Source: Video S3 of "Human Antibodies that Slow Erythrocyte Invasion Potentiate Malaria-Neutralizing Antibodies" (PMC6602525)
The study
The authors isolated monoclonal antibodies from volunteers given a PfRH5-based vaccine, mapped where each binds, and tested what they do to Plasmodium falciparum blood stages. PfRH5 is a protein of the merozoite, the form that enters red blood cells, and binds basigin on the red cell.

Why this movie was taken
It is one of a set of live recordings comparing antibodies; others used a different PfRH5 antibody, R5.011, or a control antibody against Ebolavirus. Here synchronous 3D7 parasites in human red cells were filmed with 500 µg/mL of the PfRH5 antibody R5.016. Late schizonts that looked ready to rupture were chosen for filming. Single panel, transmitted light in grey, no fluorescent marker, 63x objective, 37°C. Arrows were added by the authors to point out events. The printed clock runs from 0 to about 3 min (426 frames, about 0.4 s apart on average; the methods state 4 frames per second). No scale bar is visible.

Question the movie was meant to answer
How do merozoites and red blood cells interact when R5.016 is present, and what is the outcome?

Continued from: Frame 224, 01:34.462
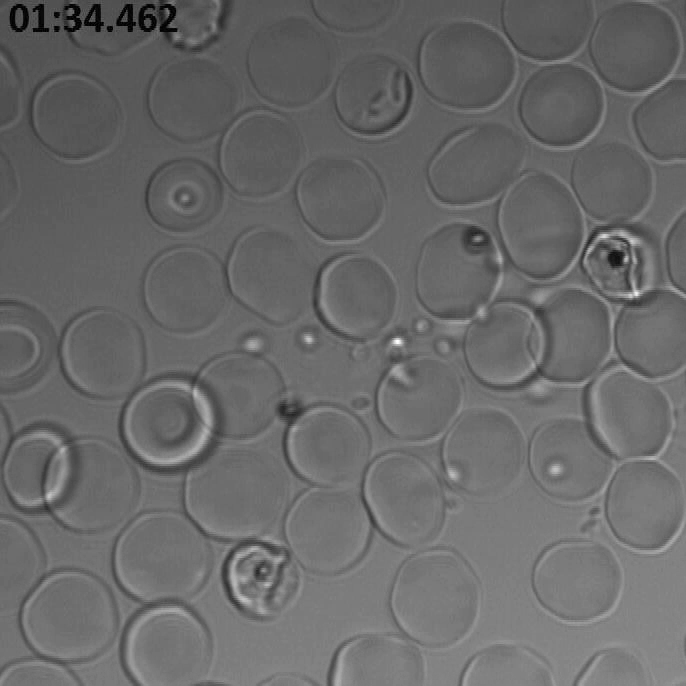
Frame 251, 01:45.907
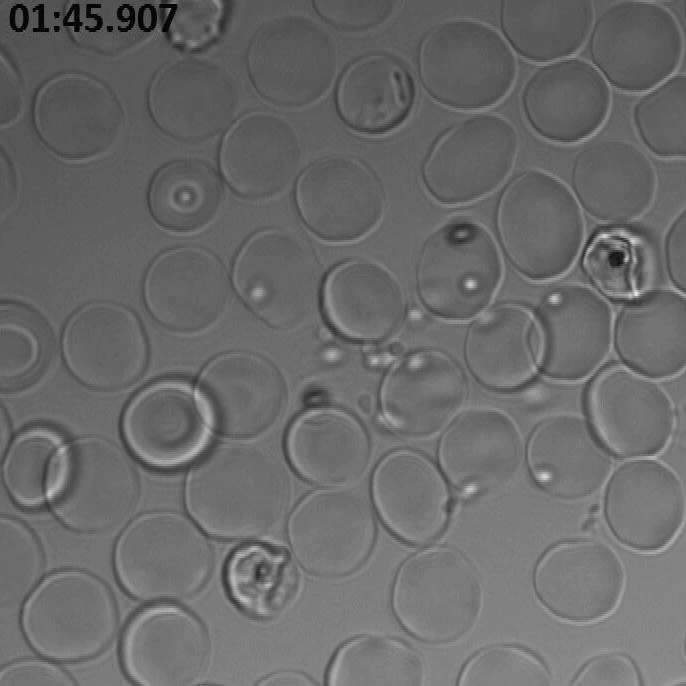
The merozoites still reach and leave red cells at about 1 min 46 s, so R5.016 has not removed their access to hosts, yet none visibly commits. On the arrowed cell, one lies over the face by 96.6 s, two by 98.3 s and three by 100 s. They shift and blur, then by 105.9 s have redistributed toward the rim while the cell stays round. The first of these grains emerges from the wedge-like streak, which supports a tilted merozoite there.

The small dark body at the oval cell's rim stays put for the whole interval, and a bright merozoite repeatedly touches beside it. The body barely moves while the cell beside it shifts, so it is probably a merozoite resting on the coverslip and not one held by its host.

The parasite on the more distant cell moves to the rim at 98-100 s and back over the face by 102 s, which argues against it having entered. Another slips into the gap beside its host and regains the rim, and one newly reaches a red cell beyond the swarm, where it stays for the rest of this interval.

Gliding, weak adhesion or drift could all produce this wandering. No strong deformation, entry or spiking is visible, consistent with failure after attachment.

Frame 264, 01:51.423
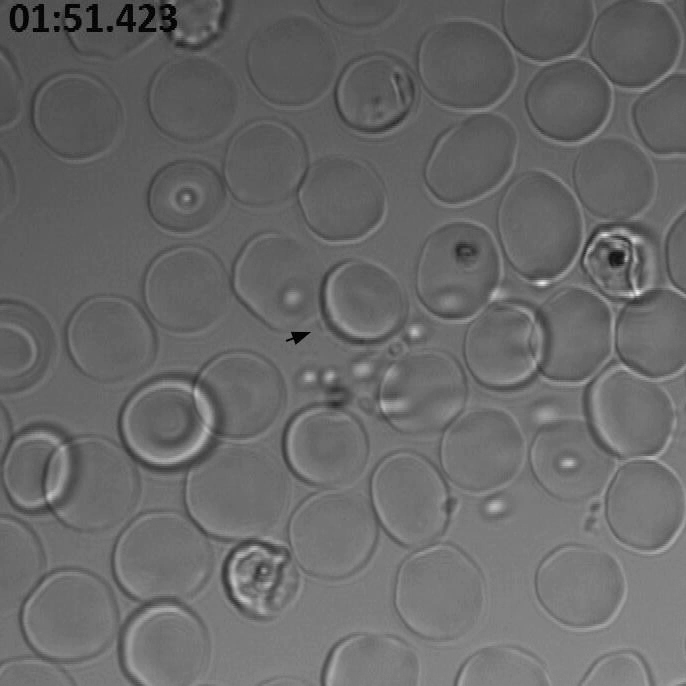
Merozoites still exchange hosts nearly two minutes after egress, with contact ending in release rather than entry. The parasite at the lower rim of the arrowed cell's neighbour slides outward from about 47 s past the minute and by 49.7 s is in open medium, leaving that cell smooth. Another leaves one red cell's upper edge and appears to reach the rim of the next by 50.6 s.

The authors' new arrow marks the lower flank of the cell across the swarm, where a faint grain touches the rim. It is probably a weak or defocused contact, since I see no clear buckling there.

The merozoite on the more distant cell moves from rim to centre, and the one beyond the swarm crosses its host's face. I had noted that this latter one remained, but it too is mobile. The haemozoin also moves inward, so drift may contribute. The arrowed cell loses most overlying grains, keeping a streak at one rim. No entry or spiking is apparent.

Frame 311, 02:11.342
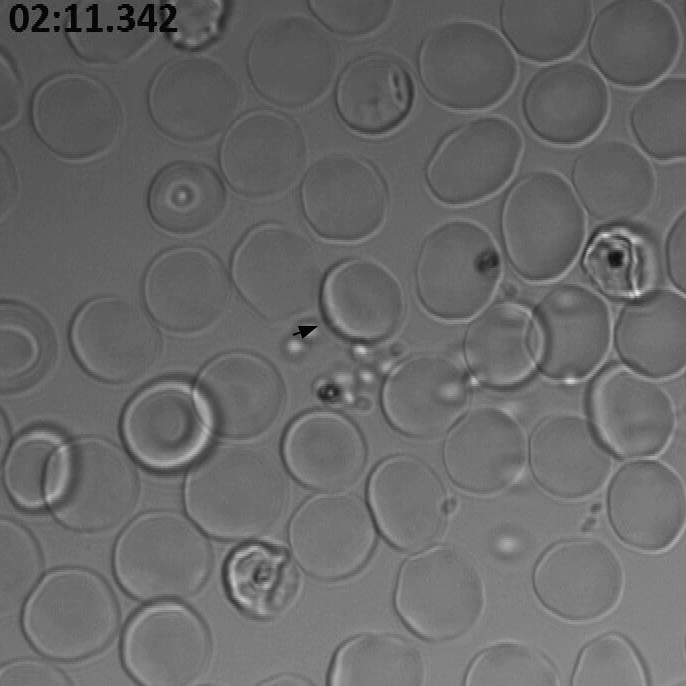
The merozoites still sample red cells about two minutes after egress, but their contacts end in release. At the newly arrowed cell across the swarm, one parasite comes from over the adjoining red cell, reaches the flank at about 1:55, lies just inside the rim until about 1:57, and is back outside near the arrow by 1:58, where the rim shows a small dark notch. It then moves off. No parasite is left there by 2:01 and the cell keeps its overall shape, but faint knots remain along that rim and persist to 2:11. They may be a slight lasting mark on the membrane, without projecting spikes; a small tilt of the cell could also change the rim.

The merozoite centred on the more distant cell disappears from there by 1:58, when a grain sits at that cell's rim. The rim is clear by 2:01, so detachment is likelier than entry. Over the originally arrowed cell, parasites cross the face and return to the edges, while others reach the overlapping pair of cells nearby.

The pigment beside the free daughters drifts off a red cell's rim, so flow or diffusion may move merozoites too. Without strong buckling, visible entry or spiking, the parasites probably fail before junction formation, consistent with R5.016 blocking PfRH5, though fading motor activity could contribute by now.

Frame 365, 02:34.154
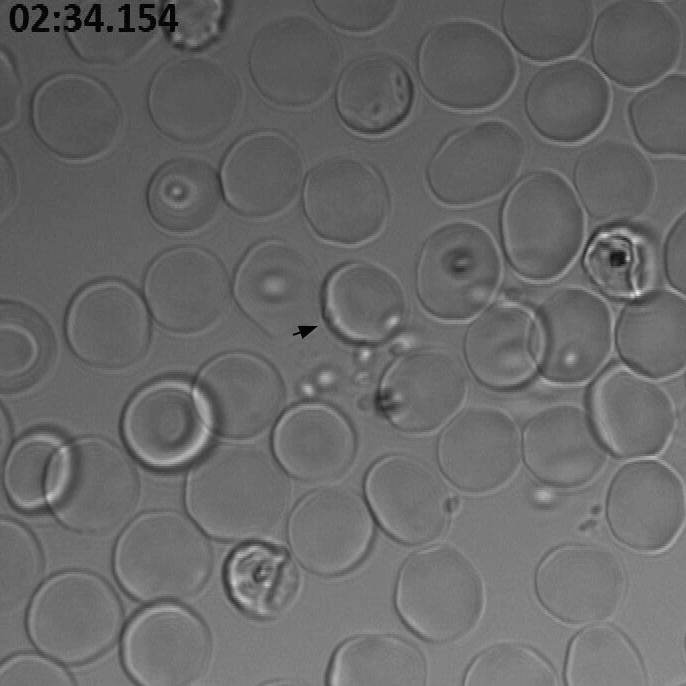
Two and a half minutes after the recording began, merozoites still touch one red cell, let go and move to another, so contact with R5.016 present stays reversible. At the newest arrow, a parasite touches the cell's flank at about 2:15. The rim under it shows a small notch at 2:15 and again at about 2:16.4-2:17.7, and closes to a continuous line in between and afterwards. This is probably a repeated weak tug, though the halo of an overlapping merozoite could mimic it. The parasite sits just off the rim by 2:19, crosses the gap and by 2:30-2:34 appears to lie over the adjoining red cell, while the first host keeps its overall shape. By 2:34 another merozoite overlaps this cell's opposite lower rim.

Over the originally arrowed cell, parasites move between face and edge until its face is nearly clear. Others wander across the overlapping pair. The pigment near the free daughters reaches the originally arrowed cell's rim by 2:23 and stays, while the other pigment body moves from its cell's edge toward the centre. Such passive bodies suggest that drift explains much of the traffic, and merozoite motility may be fading. I see no strong buckling, entry or spiking; merozoites that arrive this late may no longer be invasive, so the early contacts are better evidence of a block.

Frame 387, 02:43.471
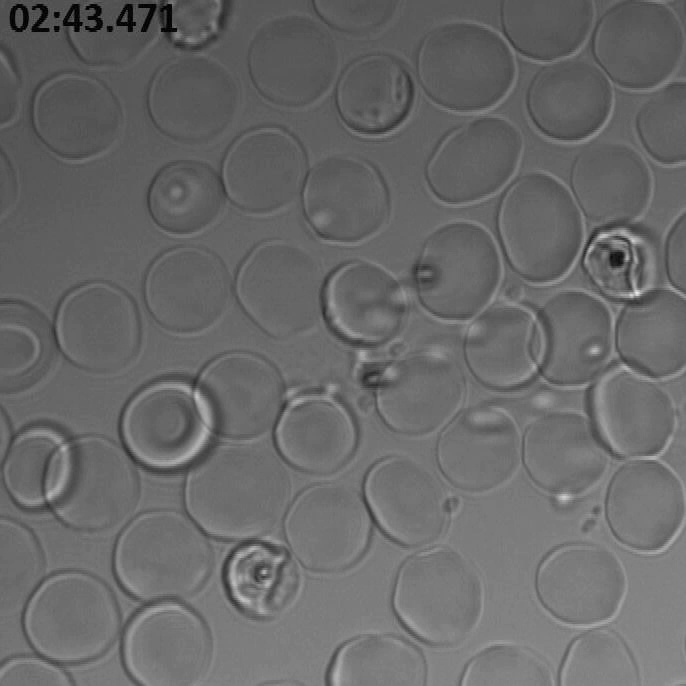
Merozoites are still passing from cell to cell, and the clearest case ends in release again. The one I placed over the red cell adjoining the arrowed cell drifts from its centre to its upper edge by about 2:40, then lies over the lower part of a third red cell by 2:43. It leaves a smooth host behind, so it had not entered that cell.

At the newest arrow, one or two merozoites move over the face opposite the arrow at 2:36-2:37, reach the rim by 2:39-2:40, and blurred grains overlie the cell again by 2:43. Its arrow-side rim stays dark and slightly uneven but does not become spiky. A merozoite at another host's lower rim separates near 2:40 and touches again by 2:42, a short-lived contact without a firm hold.

Both pigment bodies also move, one from over its cell to the rim, so drift could explain much of this traffic. Contact still outlasts any sign of invasion, as expected if R5.016 blocks PfRH5, but merozoites this old may have lost competence anyway.

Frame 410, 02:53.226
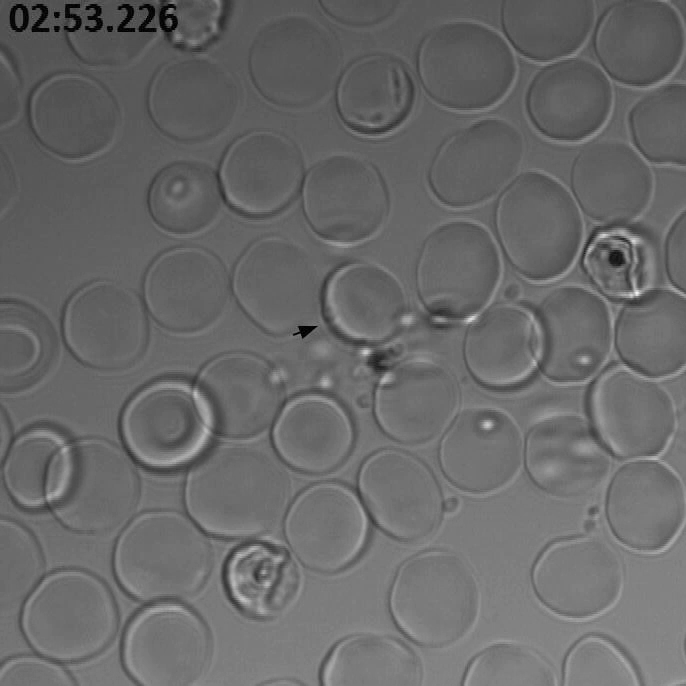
Nearly three minutes in, merozoites still roam over red cell surfaces with R5.016 present, and none visibly goes in. On the newly arrowed cell across the swarm, a blurred parasite shifts across the lower face toward the rim by about 2:50, and the face is largely clear by 2:53. Another grain lies just off its opposite side. The cell stays round; its persistent dark, slightly uneven rim may reflect tilt as much as membrane pulling.

The merozoite last seen over the third red cell moves to the lower edge and fades to a faint streak, leaving a smooth host; detachment or defocus is likely. Farther off, two parasites share a cell's face at 2:47, but only one remains clear by 2:53, still wandering. The longest contact is on the farther cell of the overlapping pair, where one merozoite has stayed over the face since about 2:28. In these 10 s it roams over about a quarter of the cell's width and stays bright, and its host is not deformed. That is lingering, weak adhesion or drift above the cell, not a junction fixed at one point.

One pigment body crosses from rim to centre to lower rim within about 5 s, so passive drift can match much of this movement.

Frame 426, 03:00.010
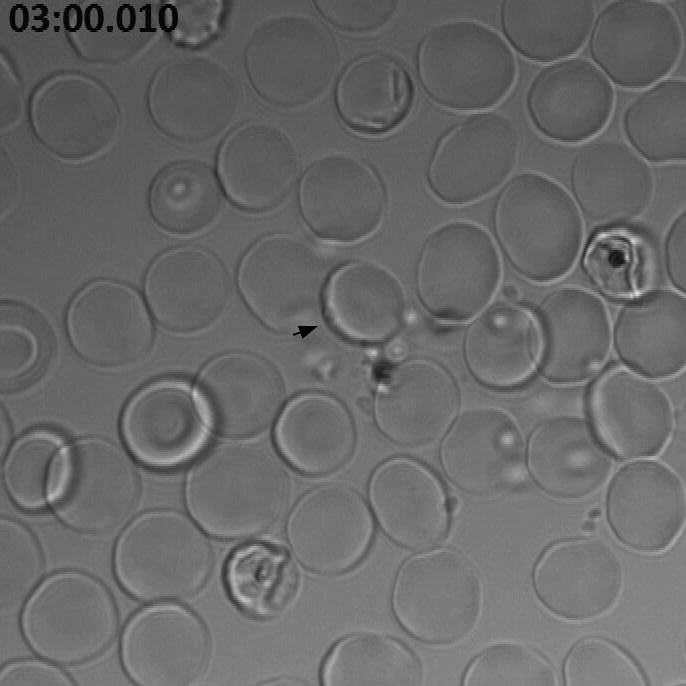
At three minutes the merozoites still touch red cells without committing to them. A merozoite on the cell below the overlapping pair moves from its face to the upper rim by about 2:54, back inward, out to the edge beside its neighbour by 2:57, then inward again by 2:58-3:00. A parasite anchored by a tight junction would not roam like this. The most persistent one, over the farther cell of the pair for about 30 s, also still shifts about, bright and uninternalised, above an undeformed host.

At the arrowed cell, a grain crosses onto the face opposite the arrow at 2:54 and returns to the rim within a second; grains stay just outside that edge. Another merozoite appears over the nearer cell of the overlapping pair from about 2:55 and wanders there. The hosts stay free of spikes.

Over the whole recording, merozoites egressed, attached and once strongly buckled a red cell, but none visibly entered and no host became spiky. In other work, blocking PfRH5-basigin leaves vigorous deformation but abolishes the spiky response, whereas blocking the later AMA1-RON2 junction leaves spiking intact (PMC4344246). The pattern here therefore fits R5.016 blocking the PfRH5 step, after deformation and before the junction. One rupture without a control cannot prove this, spiking does not follow every invasion, and defocused merozoites could be missed.

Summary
A mature *Plasmodium falciparum* schizont ruptures to release merozoites, which must attach to a red cell, reorient, bind basigin through PfRH5 and form a tight junction before their motor drives them in. Here the first merozoite emerged at 2.9 s and the rest were out by about 4-5 s. From 9.7 s merozoites folded the adjacent red cell strongly, deepest at 11-12.7 s; it was nearly round again by 16.5-18 s. Weaker tugs followed: a doubtful one at 34-36.5 s on that cell, clearer ones at 46-47 s and about 49 s on the cell across the swarm, and small rim notches on the same cell at 1:58 and 2:15-2:18. That rim stayed slightly uneven but grew no spikes. Merozoites spread, crowded some red cells (about five at 64.8 s on the first cell) and repeatedly left them. One drifted off and settled as a small dark body beside an oval cell from about 1:31, and one stayed over a single cell for the last 30 s, still roaming. Contacts continued to 3:00, increasingly resembling the drift of loose pigment. No merozoite visibly entered, and no red cell became newly spiky.

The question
With R5.016 present, merozoites still egress, touch several red cells and deform at least one strongly, but the visible outcome is release without invasion. The fold at 9.7-15 s and the brief pull at 46.2-47.0 s show that interaction survives; the frames at 45.765 and 01:12.389 show multiple contacts, and 03:00.010 shows unspiked hosts with wandering parasites.

The movie answers the question partly. Strong deformation without spiking matches what others saw when PfRH5-basigin was blocked, and not a block at the later AMA1-RON2 junction (PMC4344246). R5.016 does not stop PfRH5 binding isolated basigin, but it largely stops binding to the basigin-PMCA complex (PMC10569788), so that contact is a likely target. In two companion recordings from the paper, an attacked red cell stayed deformed for tens of seconds or longer and ended rounded and shrunken; nothing like that happened here. This movie cannot show PfRH5 binding, prove the antibody is responsible from one rupture without a matched control, or exclude entry by a defocused merozoite.

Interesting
1. Strong deformation occurred only once, within about ten seconds of egress. Motor activity or apical secretion may decline quickly, or adhesion may weaken after a failed attempt. I am moderately sure of the pattern and unsure of the cause. Many ruptures could be scored for deformation against merozoite age, with control antibody and cytochalasin D.

2. Some merozoites visited successive red cells, while pigment bodies drifted over similar distances. One free merozoite moved about a third of a red cell's width in five seconds, in random steps that diffusion can explain. Much late traffic may therefore be passive. I am fairly sure contacts were reversible, but less sure of individual identities. Tracking labelled merozoites alongside inert beads, with and without cytochalasin D, would separate gliding from drift.

3. Small dark or ring-like bodies near the rupture site and beside the oval cell are probably merozoites at another depth, settled on the coverslip. One was followed as it changed from bright grain to dark disc, back, and then to a fixed dark body that kept its place while the cell beside it moved. I am fairly sure for that one and less sure for the others, which could be membrane vesicles. Imaging in three dimensions with a merozoite label would test this.

